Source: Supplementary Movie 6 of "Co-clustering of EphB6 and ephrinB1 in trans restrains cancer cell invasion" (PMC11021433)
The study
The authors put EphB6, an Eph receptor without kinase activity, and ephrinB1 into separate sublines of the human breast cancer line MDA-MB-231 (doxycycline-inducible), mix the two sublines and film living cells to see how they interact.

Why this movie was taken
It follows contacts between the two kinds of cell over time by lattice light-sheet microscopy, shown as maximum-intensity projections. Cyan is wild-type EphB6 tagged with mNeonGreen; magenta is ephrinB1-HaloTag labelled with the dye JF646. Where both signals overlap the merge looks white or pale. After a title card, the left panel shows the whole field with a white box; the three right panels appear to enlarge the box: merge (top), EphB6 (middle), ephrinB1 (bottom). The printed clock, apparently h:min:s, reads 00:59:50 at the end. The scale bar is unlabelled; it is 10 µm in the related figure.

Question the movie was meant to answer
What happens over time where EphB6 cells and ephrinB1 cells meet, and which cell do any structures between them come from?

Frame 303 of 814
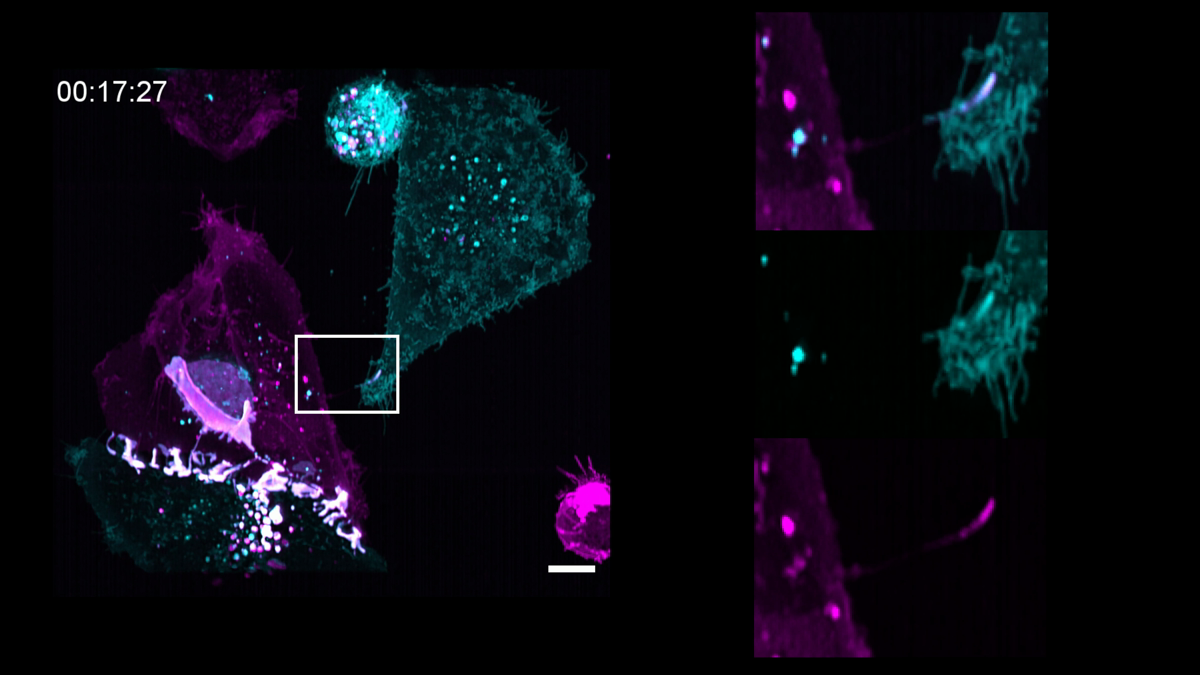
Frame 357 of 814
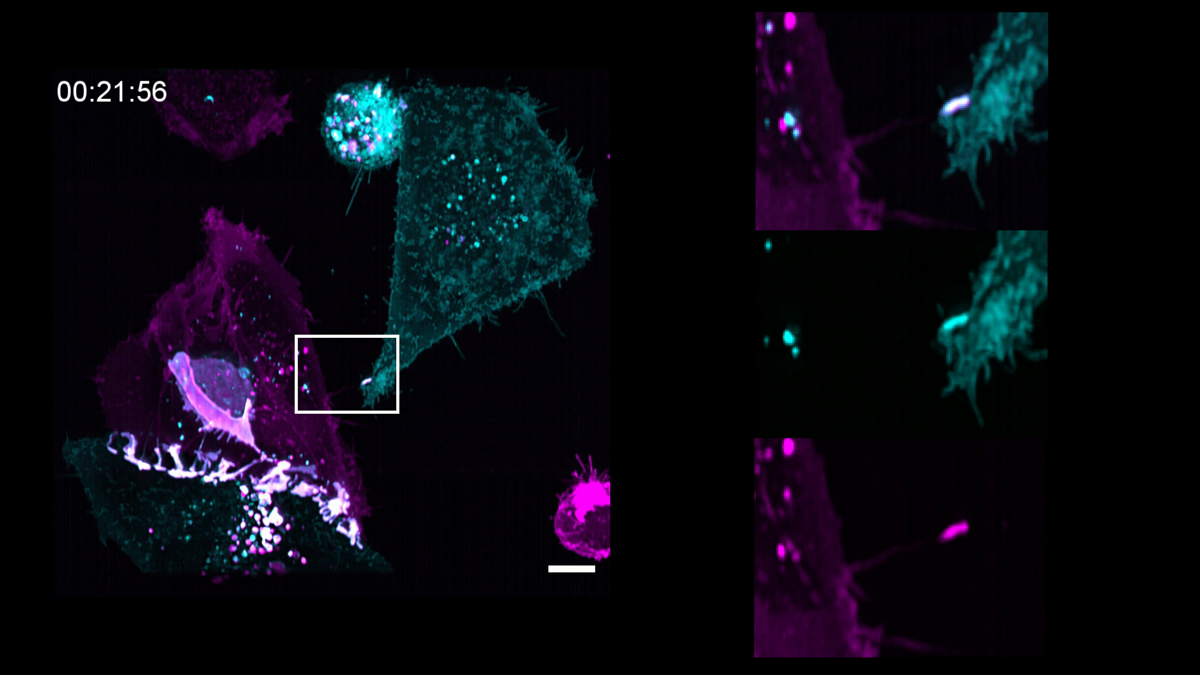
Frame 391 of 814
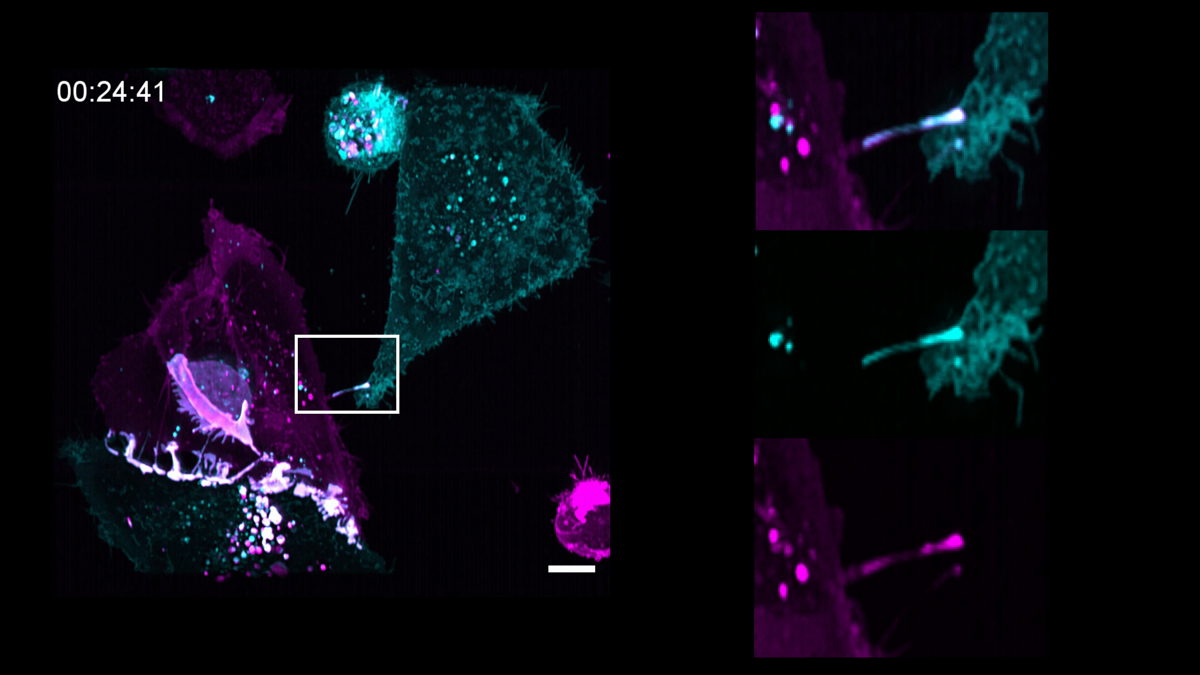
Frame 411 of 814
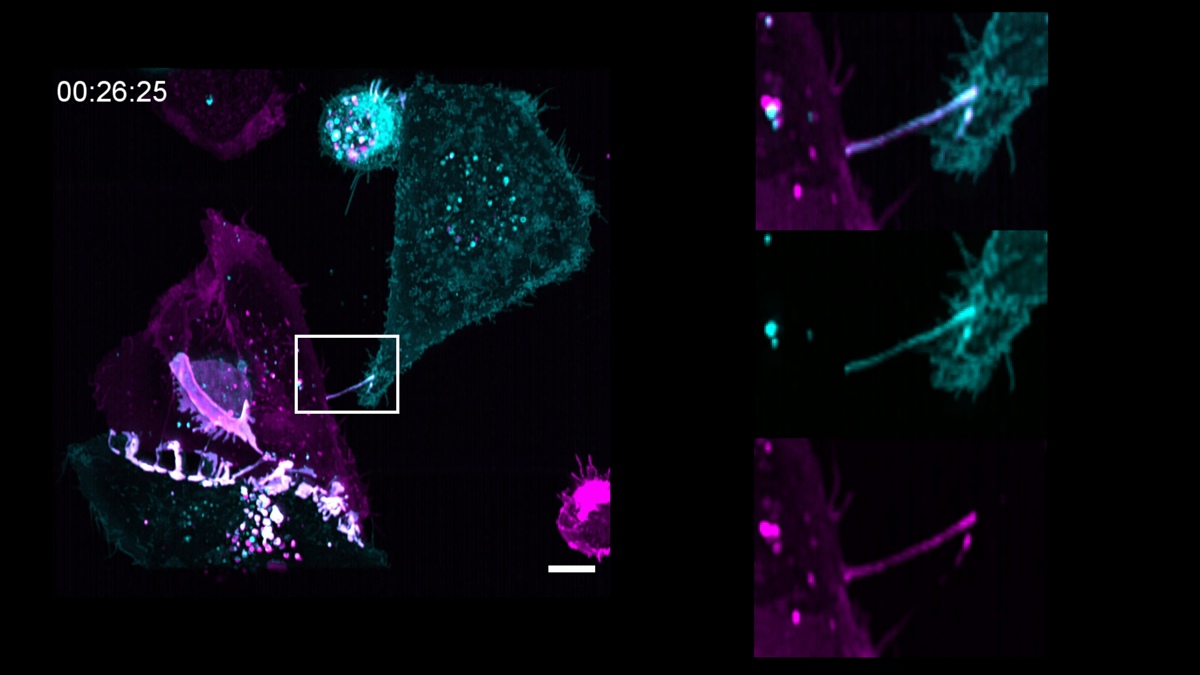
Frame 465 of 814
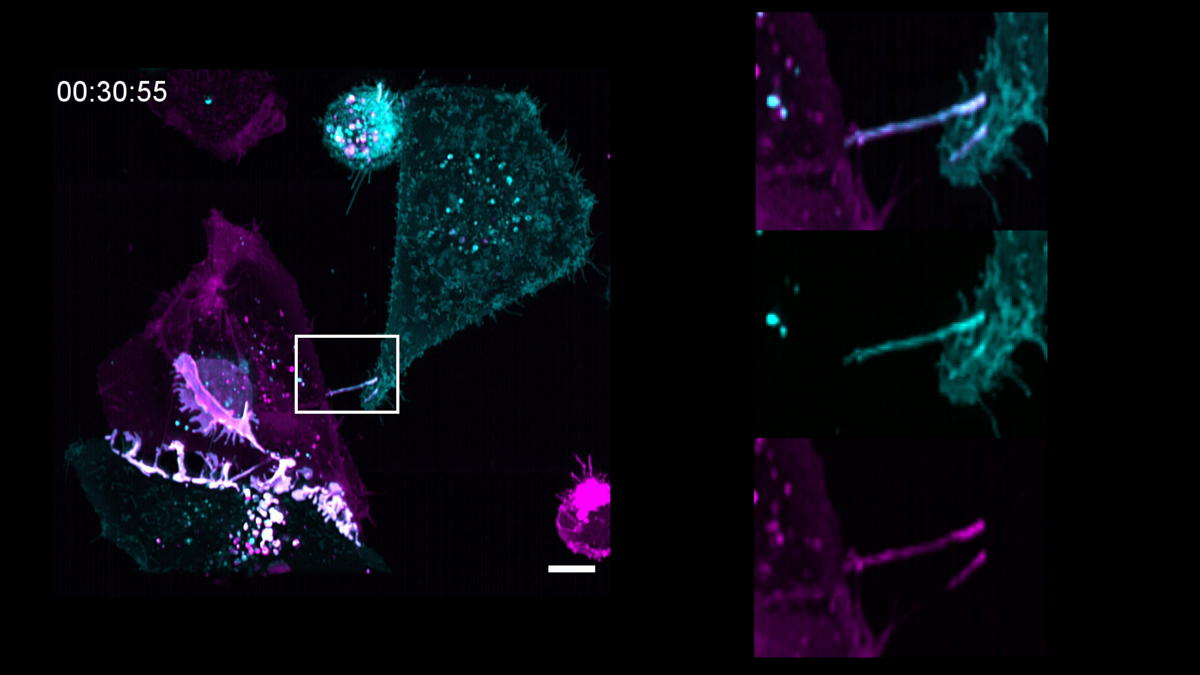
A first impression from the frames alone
A smooth patch of co-clustered membrane becomes a one-sided brush of many fingers. Seen: the bar is smooth-edged for about the first 14 minutes. It grows short fingers by 20-22 min and carries a dense fringe of more than a dozen by about 34 min, which lasts to 59:50. The fingers grow almost only on the side facing the older EphB6 border, and the bar looks narrower once the fringe is long. At the young contact, by contrast, each cluster made a single tubule. Inference: a large co-cluster may fragment into many outgrowth sites at its edge, as a membrane instability or patterned actin nucleation would do, with something fixing the direction, such as flow in the ephrinB1 cell, membrane tension or substrate access. Who supplies the finger membrane is unknown. If it is an EphB6 extension, the fringe supports one-way tubules on a large scale; if it is ephrinB1 membrane, it contradicts the title claim.

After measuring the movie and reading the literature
Bright bar slides away, leaving a fringe
In one cell, a bright bar of joined receptor and ligand membrane slides about 5 µm across a patch whose area hardly grows, so most of the widening of its finger-edged fringe is the bar moving away, after a short burst of real finger outgrowth of about 1-2.5 µm.

The first reader saw a smooth co-clustered bar become a one-sided brush. The brush is real, in one patch of one cell, but growth is only part of how it forms. What cannot be tested here comes first: with maximum projections and no separate membrane or actin marker, neither the parent membrane nor the force can be known, and a sheet hidden by the bar cannot be ruled out.

At the start a bright band lies beside a dim double-positive disk over the middle of the ephrinB1 cell. Fingers appear at about 15-24 min on the side facing the old border and remain. A conservative count rises from 1-3 edge features to 8 at 28-34 min and 9-10 after 40 min.

Two movements were confounded. Finger tips advance between 22 and 28 min by 2.5, 0.9, 0.9 and 0.2 µm in four sectors, then gain only 0.1-0.2 µm in the next half hour. So true outgrowth happens in 3 of 4 sectors and is short. Meanwhile the bar slides away: its edge retreats 5-7 µm from 20 to 55 min on all six lines measured. In the two best sectors, bar retreat exceeds tip gain by about 7 to 10 times; in one sector the two are equal over 20-34 min. The patch as a whole grows by no more than 6% at any threshold, and shrinks at high ones, while its bright part drops from 107 to 45 µm². Fingers keep fixed angles once formed.

The fringe therefore widens mainly because the bar leaves. That also makes one-sidedness less puzzling: the fringe lies on the trailing side, with a few nubs elsewhere. Retraction fibres are the natural comparison, but evidence is divided: the notches between fingers recede in two sectors and advance in two, and in the first 22 min the outer edge retreats with the bar, leaving little. Brief protrusion followed by uncovering of a sheet fits equally well. Correlation-based drift checks failed; the argument against drift is that bar, tips and far disk margin of the same patch move differently.

None of five other movies has a comparable patch. The paper prints the brush in Fig. 3a without describing it; its other main figures do not show it. Fragmentation, membrane instability and actin patterning remain untested, and the fringe says nothing about one-way tubule formation.

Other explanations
A. Outgrowth of many fingers at the edge of the co-cluster (first reader). For: tips advance at 22-28 min in 3 of 4 sectors; about equal to bar retreat in one sector; finger number rises. Against: tips stall after 28 min while the fringe keeps widening. As the source of finger shape about 0.45; as the main source of fringe width about 0.12. Fragmentation, actin patterning or membrane instability: untested.
B. Projection: a flat sheet already present above or below the bar was uncovered as the bar slid or tilted. For: maximum projection, little change in area, sheet at the disk's grey level at 34 min. Against: the tips lie beyond the smooth edge of 20-22 min. It can explain the sheet but not the outermost fingers. About 0.3 for the sheet; it overlaps with bar recession and is not excluded.
C. Rigid drift or a splice: excluded as the cause, because parts of the same patch move differently; not excluded by the correlation checks, which failed.
D. Parent cell: cannot be told. The paper's 3D-SIM shows double-membrane structures elsewhere; nothing here supports or contradicts one-way tubules.

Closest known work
Nearest: PMC9786993 (opened, passages): retraction fibres trail behind migrating cells and stick to the dish. Same: stationary threads on the trailing side of a moving edge. Different: here the threads are double-positive for receptor and ligand at a cell-cell contact, and the fibre reading is unproven.
PMC11021433 (opened): same experiment; co-clusters and double-membrane tubules reported, brush printed, not described.
PMC5589415 (opened, passages): ephrinB1-dependent trailing-edge retraction with trans-endocytosis, Xenopus endoderm. PMC6781437 (opened, passages): EphB/ephrinB trogocytosis during contact repulsion. Both resolve contacts by uptake; no lasting fringe in the passages read.
PMC4167701 (opened, passages): filopodia adhesions and lamellipodia cycles on matrix. PMC5836524 (opened, keyword hits only in references). PMC3046958 (abstract only).
Left as new: a single time course of a receding EphB6:ephrinB1 patch with a lasting finger-edged fringe.

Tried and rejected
The straightened-strip count was noisy and its bar edge jumped late; replaced by polar unwrapping. Hand-placed intensity boxes first hit the wrong objects, then redone. First control line missed the tubule, redone. Drift by phase or 1-D correlation was rejected: near-zero shifts even where the bar moved, 5-7 µm jumps at poor correlation elsewhere, and the white box in one region. My first draft claimed that the edge between pinned points is pulled in; notch data do not support it generally. Early polar tip values include threads and were not used. Colour ratios were not used to assign the parent cell because display scaling and saturation differ.

